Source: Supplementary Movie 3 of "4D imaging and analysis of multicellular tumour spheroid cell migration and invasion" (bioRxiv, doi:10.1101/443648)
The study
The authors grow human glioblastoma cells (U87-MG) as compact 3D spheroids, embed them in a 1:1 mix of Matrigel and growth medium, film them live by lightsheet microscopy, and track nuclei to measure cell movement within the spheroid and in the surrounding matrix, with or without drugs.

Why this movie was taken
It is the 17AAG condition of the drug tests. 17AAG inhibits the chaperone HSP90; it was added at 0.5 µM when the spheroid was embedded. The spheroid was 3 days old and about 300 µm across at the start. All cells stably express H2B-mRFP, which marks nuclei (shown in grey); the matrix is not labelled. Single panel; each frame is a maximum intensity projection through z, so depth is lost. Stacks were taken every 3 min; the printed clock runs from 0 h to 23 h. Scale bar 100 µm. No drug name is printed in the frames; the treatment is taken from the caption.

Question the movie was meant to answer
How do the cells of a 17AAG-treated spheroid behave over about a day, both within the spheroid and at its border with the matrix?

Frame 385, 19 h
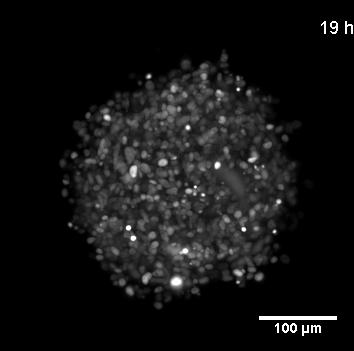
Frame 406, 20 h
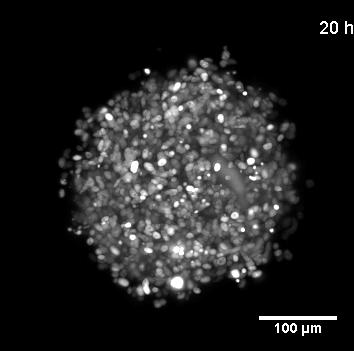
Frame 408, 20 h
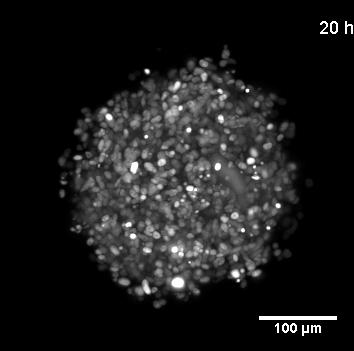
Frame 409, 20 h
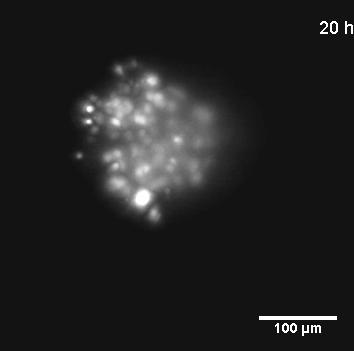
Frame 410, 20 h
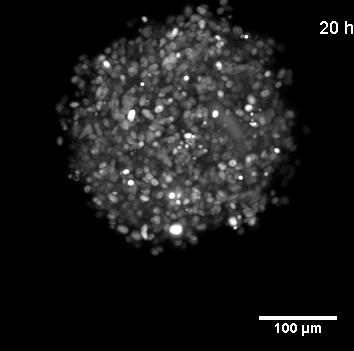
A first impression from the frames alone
A newly condensed body travels about 30 µm and docks with another compact body. Seen: an oval nucleus gives way to a compact bright body at about 17.3 h. This body moves roughly 30 µm in under 2 h and comes to rest against another compact body, then stays in a tight cluster. Typical inner nuclei move about 2 µm per half hour at this stage. Inference: a corpse carried inside a motile phagocyte, a push along a cell-free channel, or a rounded living cell. Meeting another compact body could be chance or could reflect collection of remnants.

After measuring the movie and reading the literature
A shrunken nucleus travels 30 µm through a tumour spheroid
In one drug-treated ball of brain tumour cells, one nucleus shrank into a bright bead within about 20 minutes and, probably dead, moved about 30 micrometres in 1.4 hours to another bead, where it kept jostling and did not settle; what moved it is unknown.

This is one body in one of three movies. What moved it is untested: there is no death marker, membrane label or depth, and the carrier test that could be run was negative (0 of 6 tracked neighbours followed it).

The first half of the finding holds. At about 17.2 h a large bean-shaped nucleus near the lower side of the projected spheroid collapses from roughly 300 to 70 µm2 in about 20 minutes and becomes a smooth bright ball. It then moves 29.5 µm in 1.45 h along a fairly straight path, with an unbroken kymograph trace. This is the largest of 192 displacements in the interval, where the median is 3.1 µm. Drift is half a pixel.

Some measurements weaken its rarity. Two of 251 nuclear tracks earlier in this movie reached over 30 µm, inner nuclei in the control and cilengitide movies do so in 0.7-3.4% of tracks per window, and among 19 automated condensation events here it ranks second by the detector's own window.

The second half does not hold as written. The body reaches another compact body near frame 378 but then covers a 53 µm path with almost no net displacement, the fastest of 203 tracks, and pulls about 10 µm away at 394-396. It stays nearby, not docked. Later several compact bodies mill at the same place, identities blur, and two separate abruptly at 452-455. Compact bodies meet 10 times across the movie, against 8-16 in time-shifted controls. One meeting lasted 35 frames, so a lasting contact in one pair is not excluded, but collection is not supported.

The best explanation is a dying cell moved by its surroundings. 17AAG causes apoptosis with chromatin condensation in glioma cells, and no lasting division appears for at least 2.5 h. In zebrafish embryos, neighbours' protrusions push apoptotic cells without corpse motility. Prolonged mitosis remains the main rival: the bright mass stretches or splits at 366-370, the nucleus was already moving before it condensed, and clipping prevents measuring DNA content.

No matching event was established in the other two movies, but only the leading candidate of each was viewed and saturation is heavy.

The source passages, supplement search and Figs 1, 2, 5, S3 and S4 do not mention or show such bodies. The body's speed lies within the tail of Fig 5F. It is a new instance of a known kind of behaviour, seen once, and of modest interest.

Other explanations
1) Live cell in prolonged mitosis or mitotic arrest, dragged or motile: about 20%. For: bright rounded chromatin, stretch or split at 366-370, and HSP90 inhibition can disturb mitosis (recall). Against: smooth spherical shape, no daughters for at least 2.5 h, long travel while rounded; the paper found no effect on division in 2D culture (Fig S4). DNA content could not be measured because pixels clip. 
2) Live interphase cell with a compacted nucleus squeezing through the tissue: about 7%. For: already moving and changing shape before condensation (frames 332-345); 27 µm/h path speed equals the paper's mean control track speed. Against: no return to normal size while followed. 
3) Identity swap or projection overlap creating the path: about 8%. For: 4-7 µm jumps at 364-365 and 374-375, the piece at 366-372, no z. Against: a single continuous kymograph trace with stable brightness. 
4) Stage drift or a dropped time point: excluded for this window. Drift 0.5 px; consecutive-frame correlation 0.963-0.982 throughout 340-407. The real jump is at 408-410, a 53 px shift. 
5) Active collection of corpses at one site: about 7%, overlapping with engulfment. Several compact bodies do gather there after 400, but encounters across the movie are not above chance and bodies leave again.

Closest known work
Nearest, PMC13522565 (opened by keyword): in zebrafish embryos epithelial arms push apoptotic cells, causing movement and dispersal without corpse motility; it cites its group's earlier work (searched by remembered title, not found). Same: apoptotic bodies moved by neighbours. Differs: embryonic epithelium, visible actin, tissue-scale statistics. What is left as new: one probable corpse moving about 30 µm in a glioma spheroid under 17AAG, with cause untested. 
PMC7912456 (opened by keyword): 17-AAG causes apoptosis with chromatin condensation in a glioma panel; U87-MG is among the lines listed. No 3D or movement. 
PMC6695441 (opened by keyword): engulfment by non-professional phagocytes and cancer cell cannibalism; no transport. 
PMC5438690 (opened by keyword): failed divisions in spheroids, with movement and re-joining of daughters; relevant to the mitotic rival, but no 30 µm travel. 
PMC5847236 (not opened, abstract): a model of cell shoving prompted by ovarian spheroid images.

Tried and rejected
Drift, dropped frames and the 408-410 shift as causes: rejected for this window. Local tissue flow: six neighbours moved 10.4 µm or less, in mixed directions. A small compact body near (194, 265) also moved about 10 px toward the site at 357-366, so a partly shared local movement is possible. Co-moving carrier: 0 of 6 tracked neighbours. Docking as attraction: encounters not above time-shifted controls. Excluding mitosis by conserved signal: not possible because bright pixels clip. Matching events in control and cilengitide: the leading candidate of each was a brightness-step artefact. A ring-shaped nucleus below the body at 354-361, considered as an engulfing cell, stayed behind. The two bodies that fly apart at 452-455, considered as a division, move about 10 µm per 3 min, too fast for ordinary anaphase (inference), and cannot be tied to the original body.

